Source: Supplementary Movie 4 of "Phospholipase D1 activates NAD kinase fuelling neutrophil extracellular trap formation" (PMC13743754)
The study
The authors use lipid measurements, enzyme assays and imaging of human blood neutrophils to ask how lipid-producing enzymes, including phospholipase D (PLD), relate to the cells' response to activation. One such response is release of neutrophil extracellular traps (NETs), webs of decondensed chromatin.

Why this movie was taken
It is one of five live movies comparing unstimulated cells, PMA alone, and PMA after different inhibitors. Here neutrophils from healthy donors were pre-treated with a pan-PLD inhibitor (the movie description does not say which; routine pre-treatment was 30 min), then stimulated with the mitogen PMA (50 nM in the paper's NET assays). Blue is Hoechst 33342, a DNA dye; the grey image appears to be transmitted light. Confocal time-lapse over 4 h, 100 frames, no printed clock; frame interval not given. The description lists 2 donors, but the first and last frames show one panel each; whether the donors follow one another in the file is unclear. Scale bar 10 µm.

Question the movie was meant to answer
How do the DNA and overall appearance of neutrophils behave over 4 h of PMA when PLD is inhibited?

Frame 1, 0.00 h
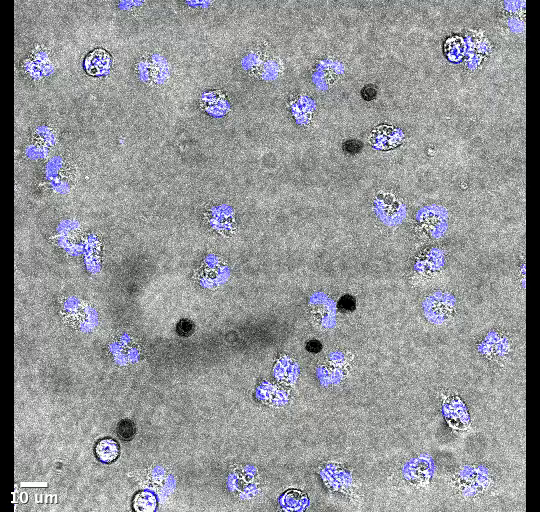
These are human blood neutrophils, short-lived phagocytes with a segmented nucleus and granules loaded with proteases and myeloperoxidase. From other work, PMA bypasses surface receptors and activates protein kinase C directly, which switches on NADPH oxidase. The resulting oxidants help release elastase and myeloperoxidase from granules, histones are cleaved, chromatin loosens, the nuclear envelope fails and DNA finally spills out as a NET, usually over 2 to 4 h. PLD makes phosphatidic acid from phosphatidylcholine, a lipid implicated in oxidase activation, granule traffic and membrane remodelling. Blocking PLD therefore asks whether this sequence still runs to completion.

At the start, the chromatin is still confined to the nuclei: Hoechst marks separate lobes, horseshoes and rings around granular cytoplasm, with no DNA clouds or strands between cells. Because Hoechst 33342 enters living cells, its signal shows nuclear shape, not death. Many cells have indistinct margins and spread-out lobes, suggesting they are flattened on the substrate, and some contain vacuole-like clearings. This study's unstimulated neutrophils stay mostly round, and in other work PMA-treated cells have largely spread by 30 min with lobes intact (PMC10418979), so these cells are probably already activated. A few remain round and sharply outlined, probably less adherent. The dark, DNA-free discs about 6 µm wide are probably leftover red cells.

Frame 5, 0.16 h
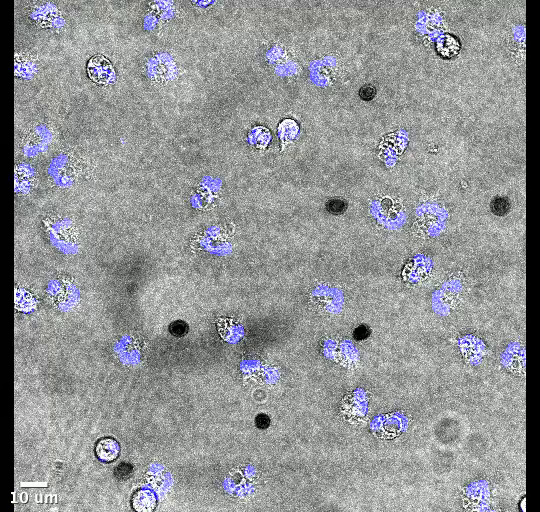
The neutrophils are still alive and crawling, with no sign yet of chromatin release. Several change shape and travel roughly 20 µm in 10 minutes while neighbours stay put, so bulk flow alone cannot explain the movement. The red cells, which have no motility, drift passively. One neutrophil below centre advances with granular cytoplasm in front and its nucleus behind, the usual polarity of amoeboid migration, probably driven by actin at the front and myosin contraction at the rear. Two others meet, round up and separate, one keeping a short tail, perhaps a retracting rear or adhesion.

Hoechst-marked lobes swing and rearrange as cells deform, but remain discrete. These are deformations of an intact nucleus rather than progressive decondensation. The vacuolated cells keep their clearings, and others stay anchored and spread. PLD inhibition therefore has not abolished shape change or motility. In this study's PMA-alone movie the cells are spread but hardly crawl over the same minutes, so motility here is greater than without the inhibitor, although one field per condition cannot show that PLD is the cause. Nuclei are not yet visibly swollen there either, so intact nuclei say nothing about the inhibitor this early.

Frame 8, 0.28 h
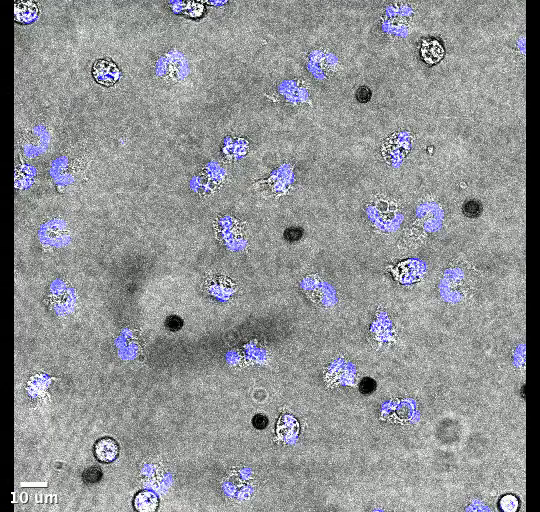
The neutrophils are still migrating, and their chromatin remains confined to lobed nuclei. One cell on the right covers about 30 µm in 7 minutes, roughly 4 to 5 µm/min, on a persistent path, while spread neighbours barely move. The red cells drift unevenly and in different directions, so a common flow cannot explain this.

The two rounded central cells flatten again and part, one trailing fine fibres that are probably retraction fibres; their rounding was therefore reversible, not a sign of death. Lower down, two others touch, are briefly joined by a thin strand, and separate. The strand has no evident Hoechst signal, which suggests a membrane tether rather than extruded DNA.

Such rapid adhesion turnover implies that actin and myosin remain active despite PLD inhibition. Nuclei bend with their cells without swelling into uniform discs, and the vacuolated cell keeps its clearings. PMA's commitment to NET release is not yet visible, which is still too early to credit to the inhibitor.

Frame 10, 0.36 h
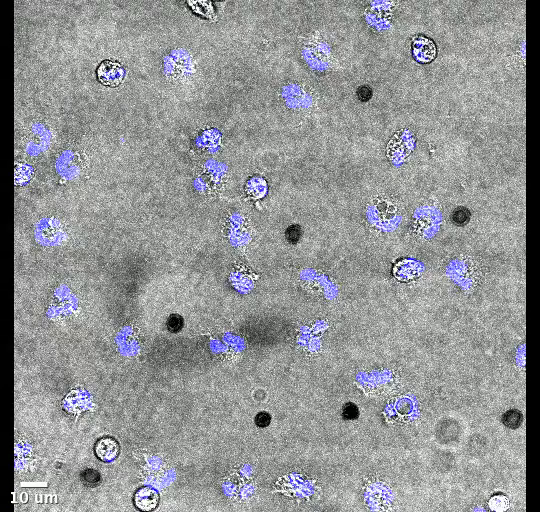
The neutrophils keep cycling between spread and rounded states and still hold their chromatin in lobes, so this remains motility rather than NET formation. The central cell that had flattened and left fibres rounds up again into a compact, sharply outlined cell with a short tail. This repeat supports reversible loss of adhesion, probably as cortical actomyosin contracts, although rounding alone cannot rule out early commitment to NETosis.

Near the bottom, one cell travels about 20 µm in 5 minutes, trailing fine fibres midway before broadening, so crawling has not slowed noticeably. Two cells right of centre also shift. One briefly extends a tail toward a nearby red cell, which then moves away, perhaps tugged; their identities are ambiguous between frames.

One of them shows several distinct Hoechst-marked lobes, evidence against progressive decondensation there. Two cells are vacuolated: one at upper right holds several clearings beside its horseshoe nucleus, and in the other, at lower right, chromatin wraps a single clearing roughly 7 µm wide, a large vacuole or possibly an ingested body. No extracellular DNA is visible.

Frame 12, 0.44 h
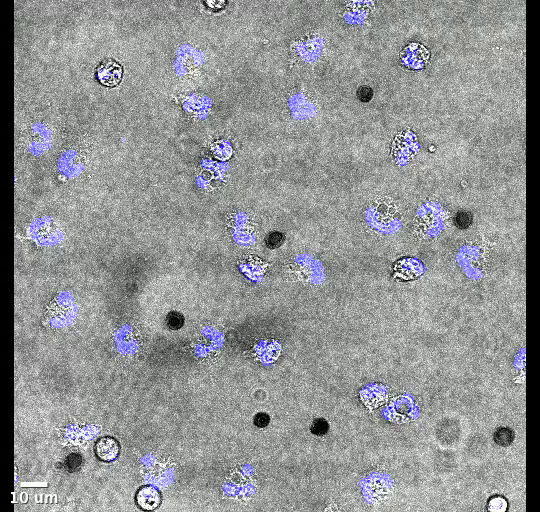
The neutrophils are still reshaping and crawling rather than releasing chromatin. The rounded central cell travels nearly 20 µm in 5 minutes and ends against a lobed neighbour. Its rounding therefore did not amount to the loss of adhesion I suggested earlier: a compact cell can still move, probably through weak, short-lived contacts and cortical contraction.

Another cell below centre moves a similar distance. It first stretches with one nuclear lobe trailing, then pulls its lobes back into a compact cluster, as expected if the rear contracts to bring a deformable nucleus along. The flat neighbour of the vacuolated cell also retracts and rounds up against it, while that cell keeps its large clearing.

Just right of centre, two Hoechst-marked lobes become a smoother crescent. This could be early loss of lobulation, but reorientation would look the same, and most other nuclei keep lobes or horseshoes. No extracellular DNA is visible, so PLD inhibition has still not been tested against the later steps of NETosis.

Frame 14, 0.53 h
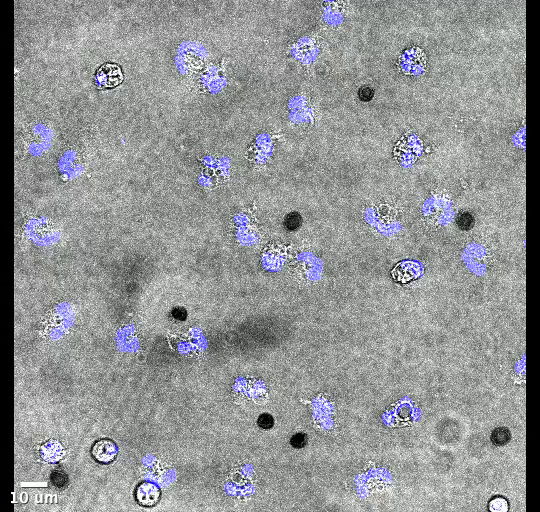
The neutrophils are still cycling between compact and spread states as they crawl, and none has released chromatin. The neighbour that had rounded against the vacuolated cell elongates and leaves, covering about 20 µm in 5 minutes. The rounded central cell likewise spreads again and leaves its lobed neighbour, so these contacts were brief and the rounding reversible. Below centre, one cell moves sideways and then turns down the field, which fits actin-driven exploration better than passive drift.

The nuclei follow these shape changes. In a nearby cell, Hoechst-marked lobes bunch together and then separate again as a thin, lacy protrusion appears, probably a ruffle or retracting edge. The crescent I flagged right of centre straightens and then hooks, showing that it is pliable; it stays smooth, so early loss of lobulation remains possible there.

About half an hour into the movie, PLD inhibition still permits adhesion turnover and migration, but its effect on NET release remains untested.

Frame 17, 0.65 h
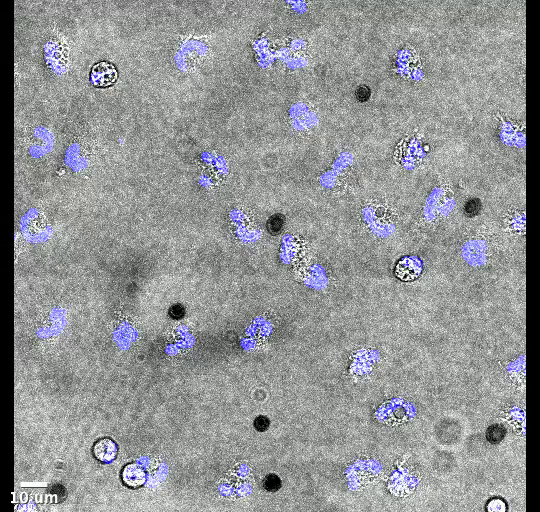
The neutrophils are still crawling, but a few nuclei now give the first hint of losing their lobed outline. In three nearly stationary cells, the C-shaped or hooked Hoechst profile fills in to a compact, smoother mass within about 7 minutes: one left of centre, one near the right margin, and the crescent I have been following. This could be early chromatin loosening, but folding of the lobes or flattening of the cell would look the same, and other stationary cells keep clear horseshoes.

Motile cells show no such change. Two below centre come close, compact and move about 20 to 25 µm; one then spreads and its separate lobes reappear, so its rounded nucleus was reversible. Another, above centre, travels about 30 µm and draws its nucleus into two lobes joined by a narrow waist, as a flexible segmented nucleus allows. Near the top, one cell meets another and their Hoechst signals touch, more likely nuclear overlap than released DNA. No NETs are visible.

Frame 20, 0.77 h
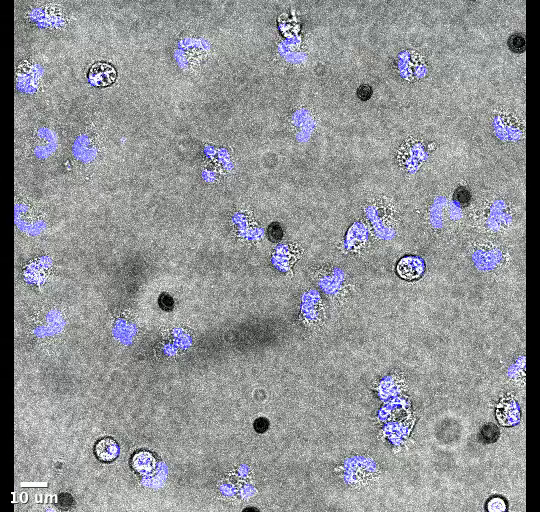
The neutrophils are still crawling and making contacts, and part of last interval's hint of chromatin loosening has reversed. The crescent nucleus right of centre, which had filled in, shows two lobes again within minutes, so its compact outline was folding or reorientation rather than commitment to NETosis. The smooth nuclei left of centre and near the right margin have not clearly re-lobed and remain candidates. At the top, the touching Hoechst signals separate as one cell pulls away before it meets its neighbour again, supporting nuclear overlap over released DNA.

Two cells converge on the vacuolated neutrophil from opposite sides. One rounds up, moves as a compact cell with a short tail and spreads against it; the other crawls up from below. A local attractant such as leukotriene B4 could guide them, as in neutrophil swarming, but chance encounter is equally possible. The vacuolated cell keeps its clearing. Elsewhere, two cells travel over 20 µm in 7 minutes, so motility persists under PLD inhibition, and no NETs are visible.

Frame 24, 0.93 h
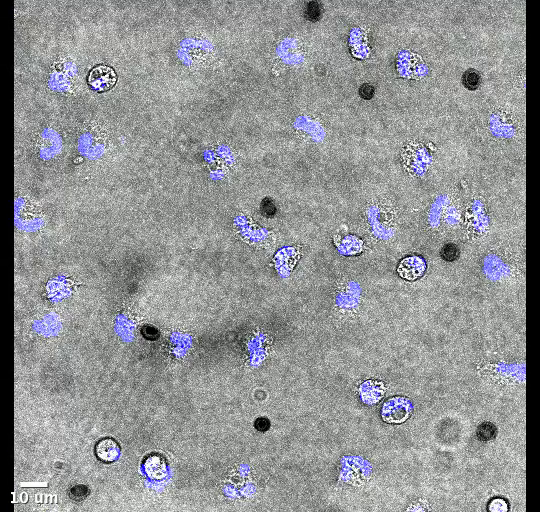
The neutrophils are still breaking contacts and crawling, and their chromatin stays confined to nuclei. The gathering around the vacuolated cell breaks up: one visitor leaves within about 2 minutes, brushes past a cell below and heads out of view, while the other rounds up alongside. This weakens my swarming suggestion, since a sustained attractant should have held or recruited cells. The vacuolated cell itself compacts into a sharply outlined oval, probably through weaker adhesion or cortical contraction, and keeps its clearing.

Below centre, the paired cells part. One travels about 25 µm in 10 minutes, and its Hoechst-marked nucleus bunches, then reappears as two stacked lobes; the other's nucleus fills in and regains a notch, so smoothing there was reversible. The smooth nucleus near the right margin stays filled, still a candidate for early loosening. At lower left, a round cell shifts over a flat neighbour; the Hoechst rim around it is probably that nucleus underneath, not released DNA.

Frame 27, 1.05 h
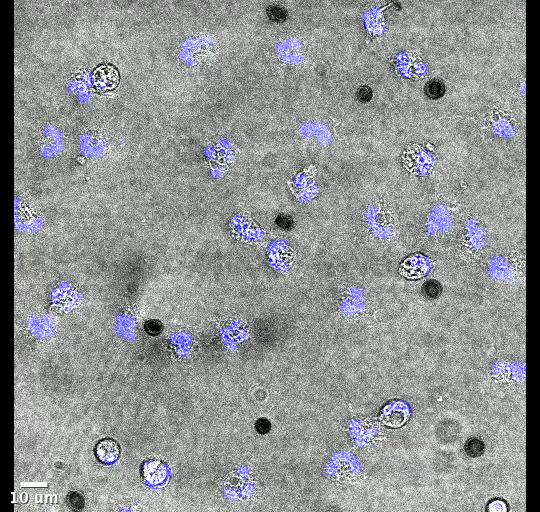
The neutrophils remain motile an hour in, and their chromatin still bends and refolds within intact-looking nuclei. A compact cell right of centre crawls about 25 µm in 7 minutes, its nucleus rounding, then stretching back into lobes as it spreads. The last visitor leaves the vacuolated cell and flattens with fine processes, while its host keeps the clearing. Near the top, another cell spreads and extends a thin strand toward a dark body; without clear Hoechst signal, this is more likely a membrane tether or retraction fibre than DNA.

Nuclear smoothing goes both ways. Below the vacuolated cell, a filled nucleus opens into an arch; at right, separate lobes merge into a filled oval in a flat, nearly stationary cell. That oval and the still-filled nucleus at the right margin could be early decondensation, but folding explains them equally well. At lower left, the Hoechst rim draws in beneath the round cell, supporting nuclear overlap rather than released DNA. No NETs are visible, still too early to credit PLD inhibition.

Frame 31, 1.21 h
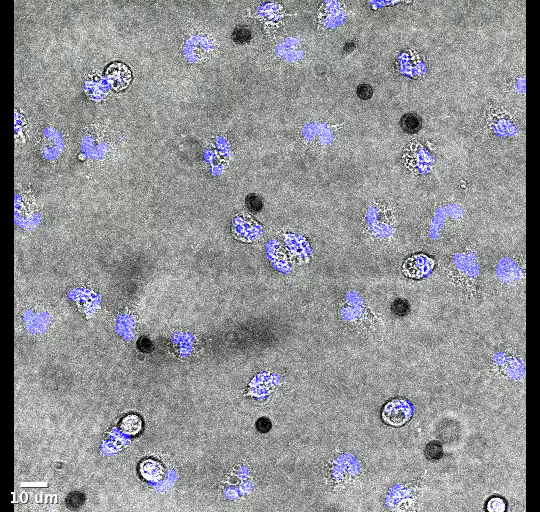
The neutrophils are still crawling, and the best candidate for early decondensation has turned out to be folding. In the flat cell at right, the filled oval nucleus opens within about 2 minutes into two Hoechst-marked parts, then unfolds into a long hook. Swollen, irreversibly loosened chromatin should not regain such a slender outline. Another filled nucleus, below and left of it, separates into two stacked lobes. The nucleus at the right margin stays filled, so it remains ambiguous.

The cells that crawl keep their earlier pace, but fewer do: large steps are now less than half as common as in the first 20 minutes. One cell above centre rounds up, travels about 22 µm and settles against a neighbour; another below centre moves a similar distance. The vacuolated cell's former visitor passes its arch-nucleated neighbour and leaves. At lower left, a newly arrived neutrophil meets a round cell, and the two shift together, probably by adhesion or pushing. The adjacent round cell has slid partly off a flat nucleus, confirming overlap rather than released DNA.

No NETs are visible at 1.2 h, still early for PMA.

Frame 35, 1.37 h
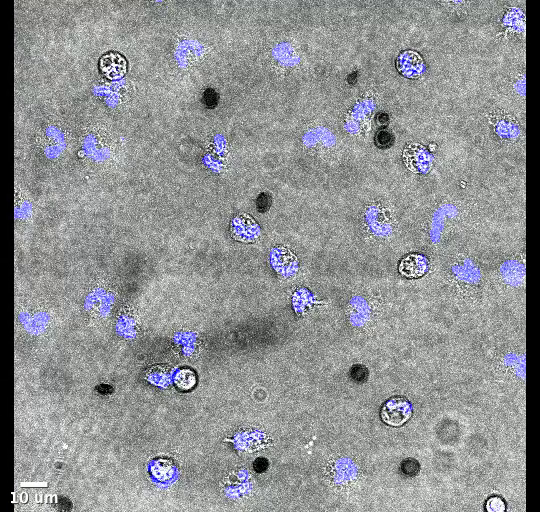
The neutrophils are still migrating and handling their neighbours at 1.37 h, with no NETs visible. At lower left, the newly arrived neutrophil and its round partner stay in contact while travelling about 26 µm together in 10 minutes, with the round cell ending in front. This supports adhesion combined with pushing or carrying over a brief collision, and means the neutrophil can still generate traction under PLD inhibition. Just below, the other round cell slides back over the flat nucleus, restoring the Hoechst rim.

Another neutrophil crawls down from the top at about 4 µm/min and reaches two red cells. The central pair separates, one cell leaving with a short tail.

At upper right, a nearly stationary cell rounds up, gains a sharp outline and stays that way for several minutes. This could be weaker adhesion, as before, or early NET commitment. Its Hoechst signal remains contained. The hooked nucleus keeps its slender shape, while stacked lobes nearby merge into a bean, probably by refolding. The right-margin nucleus remains filled and ambiguous.

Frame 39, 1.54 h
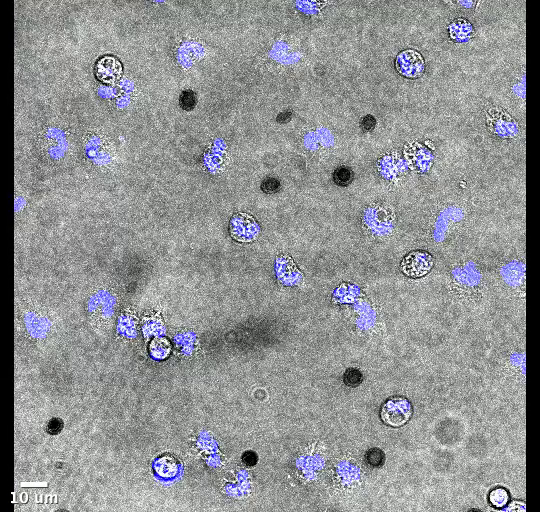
The neutrophils are still crawling and forming contacts at 1.54 h, with chromatin confined to nuclei and no NETs visible. At lower left, the neutrophil carrying the round cell turns and continues up the field, now leading while its partner is drawn about 14 µm behind it to a new resting place between two nearly stationary neighbours. The round cell goes from the front of the pair to the rear, and being dragged rather than pushed strengthens the case for adhesion between them. It also shows that the neutrophil can still repolarize under PLD inhibition.

The cell that had reached the two red cells moves on about 20 µm and settles against another neutrophil. The tailed cell from the central pair also reaches a neighbour, where touching Hoechst signals probably reflect nuclear overlap.

The rounded cell at upper right stays sharply outlined, so early NET commitment remains possible, and the upper central cell has also rounded up. Elsewhere, the hooked nucleus remains slender, whereas a two-lobed nucleus at the left fills in, probably by folding.

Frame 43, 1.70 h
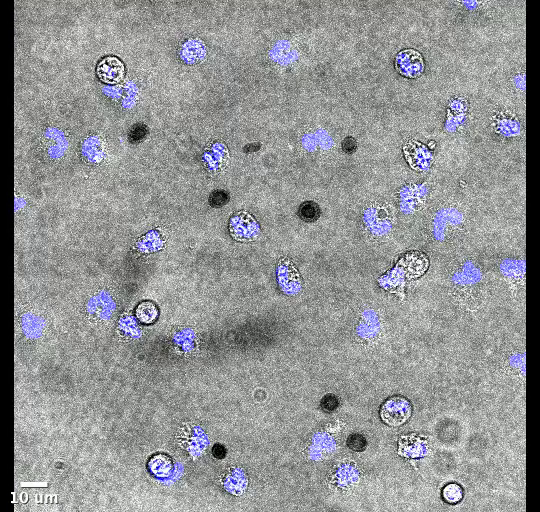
The neutrophils are still crawling at 1.7 h, and none has visibly released chromatin. The one dragging the round cell pulls it about 10 µm farther up the field, then separates within about 5 minutes and moves away, drawing out a short tail. Their bond was therefore reversible, and the spot I called a resting place was only a pause. The red cells now drift mostly the same way, so the round cell's small later shifts could be passive. Two other neutrophils, however, move across or against that drift: one descends about 30 µm at upper right, and another leaves its neighbour for a rounded cell, showing active traction under PLD inhibition.

Several arched nuclei, mostly in the left half and at top centre, fill in together. This could be early decondensation, but similar changes have reversed before. The right-margin candidate gains a shallow notch, favouring folding there. The rounded cells at upper right and centre keep discrete Hoechst-marked lobes, weakening the case for NET commitment.

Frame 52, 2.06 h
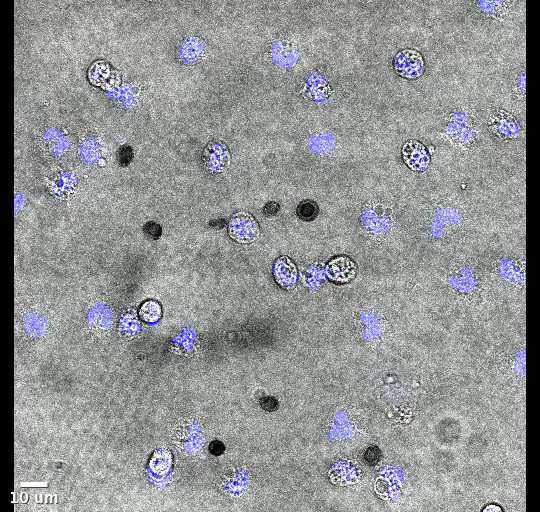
One neutrophil has now ruptured, the first lytic event in this movie. The rounded, sharply outlined cell at lower right stays intact until 1.98 h; 2.4 minutes later its border and compact nucleus are gone, leaving granular debris beside a pale haze about 20 µm long. Faint Hoechst signal in the haze suggests dispersed chromatin, so NET release is plausible. Necrotic lysis would look similar, and the nucleus did not visibly swell first.

Nuclear swelling is otherwise late here. By now the PMA-alone movie shows eight to ten smooth nuclei above 150 µm², and this field none. PLD inhibition may slow chromatin loosening, though single fields from unmatched donors cannot prove it.

Most neighbours remain intact and active. One neutrophil moves around its pale round partner, which then shifts left with it by nearly 20 µm in about 12 minutes; another cell at left travels nearly 40 µm over the whole interval. The round cell at upper left pushes out a large DNA-poor bulge. The top-centre nucleus reopens into a horseshoe, so its filling was folding. The two-lobed nucleus below it has stayed filled since about 1.8 h, and the rounded central cell's Hoechst signal grows paler and less sharply lobed: both are candidates for chromatin loosening.

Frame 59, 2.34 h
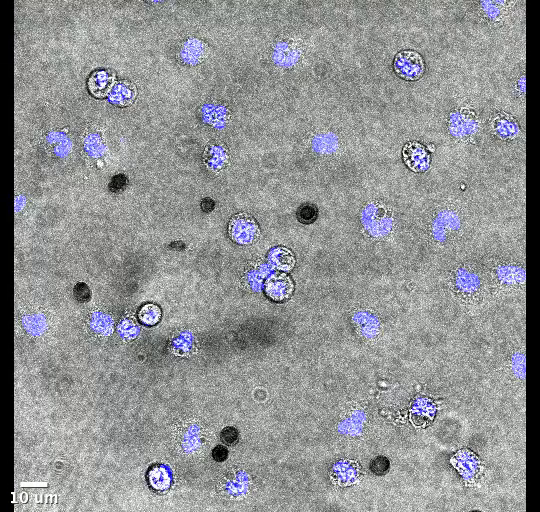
The neutrophils remain largely intact and active at 2.34 h, but the first nuclear swelling that folding cannot easily explain now begins. In the flat, vacuolated cell at upper right, the horseshoe nucleus thickens and closes around its clearing, its Hoechst area rising from about 80 to 100 µm². The rounded central cell's smooth disc also starts to widen, still contained. Both are stationary, so PMA's chromatin loosening is probably under way there despite PLD inhibition.

One neutrophil has reached the remains of the lysed cell. Carrying a large clearing, it crawls about 30 µm up the field over the interval, its clearing ending up at the rear, and stops against the granular debris. Nearby red cells drift the other way, so this is active migration. Damage signals or leukotriene B4 from the lysed cell could have guided it, but a newcomer just below heads away, so chance is equally plausible.

In the centre, the neutrophil keeps pulling its round partner left, about 23 µm, until both press against the neighbouring oval cell. Another touches the top-centre cell, then leaves, ending nearly 40 µm from its start. The debris still carries only a faint Hoechst haze, without strands, and no second cell visibly ruptures.

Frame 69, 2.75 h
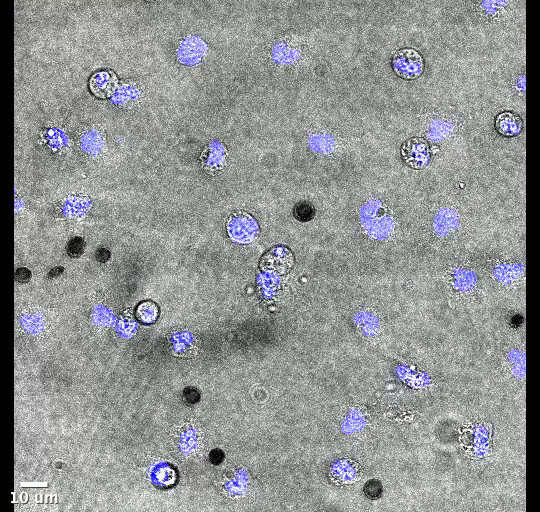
A second cell has now lysed, while chromatin loosening becomes convincing in others. In the central cluster, the dragged round partner's chromatin pales into a broad disc by 2.46 h. The cell turns granular by 2.55 h, still shows a small Hoechst-marked patch at 2.59 h, then collapses by 2.63 h into vesicles and debris. No clear DNA cloud follows, so this is membrane failure without demonstrable NET release, though diluted DNA could be missed. Its oval neighbour rounds up and enlarges to about 13 µm with only a small Hoechst-marked region left, perhaps osmotic swelling, or the nucleus turning out of the focal plane.

The rounded central cell's Hoechst disc now nearly fills it, at about 11 µm. This reverses my 1.70 h doubt about its NET commitment, although the DNA remains contained. The vacuolated cell at upper right shows the largest expansion, from about 100 to 145 µm², and a flat cell near the top left swells too. Folding cannot produce such growth.

Migration continues: one neutrophil travels about 60 µm, roughly along the red-cell drift but farther and while changing shape. The clearing-bearing visitor leaves the first debris as another approaches, so attraction remains unproven.

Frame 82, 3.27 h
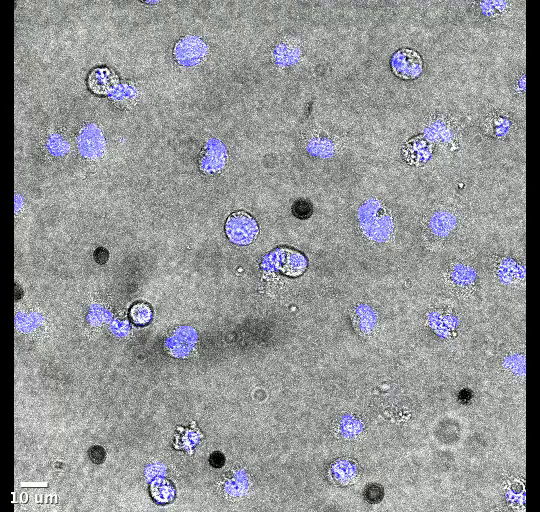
Chromatin loosening now spreads to several neutrophils while their DNA stays contained, consistent with PMA's nuclear programme advancing under PLD inhibition without visible release. Below left of centre, a cell's distinct lobes swell and begin to merge from about 3.0 h, widening the Hoechst mass from roughly 8 to 12 µm. At upper left, a second nucleus begins to swell and reaches about 11 by 14 µm, and an upper central nucleus nearly doubles its area. Simple folding should not enlarge them this much, although flattening could contribute. Onset differs between cells by up to an hour, and all of it comes later than in most PMA-alone cells.

At lower left, a spread cell rounds up by 3.19 h and bulges all around by 3.27 h with a compact nucleus. Such blebbing could reflect cortical contraction, apoptosis or early lysis.

The swollen central oval cell keeps a sharp border and shows a broader Hoechst disc again, weakening the idea that its membrane was failing. The right-margin cell re-spreads, so its rounding was reversible, and a few others still crawl. No new lysis or NETs are visible.

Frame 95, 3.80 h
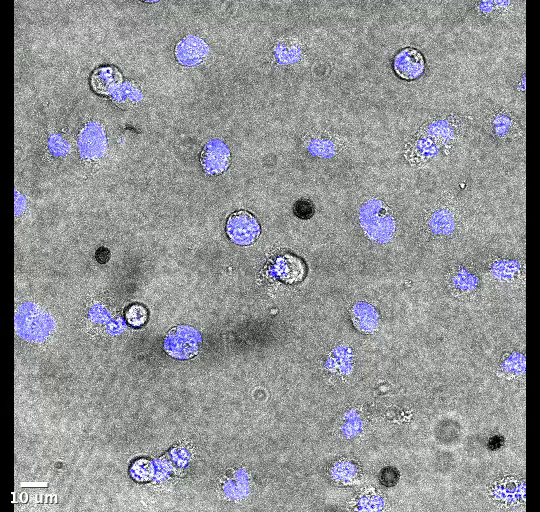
Chromatin loosening has advanced in several stationary neutrophils, but their DNA stays contained. Below left of centre, the merging lobes have become one Hoechst disc about 13 µm wide that nearly fills a sharply bounded cell. The left-margin nucleus enlarges to about 15 µm, mostly between 3.35 and 3.56 h, and the bean-shaped nucleus right of centre fills out to an oval. The rounded central cell has held its expanded chromatin for over an hour, so swelling need not lead quickly to rupture. That hold is not peculiar to PLD inhibition: in the PMA-alone movie expanded nuclei also persist as discs, some for about 2 h or more. What differs there is that most cells swell, and by about 2 to 2.5 h.

A few cells with lobed nuclei still crawl: one covers about 40 µm, brushing the bean-nucleus cell on the way. The blebbing cell smooths by 3.35 h, re-spreads and joins a nearby pair, arguing against the apoptosis or lysis I suggested. The swollen oval cell's Hoechst disc fades between 3.76 and 3.80 h while its border persists, perhaps because the nucleus left focus. No new lysis or NETs are visible.

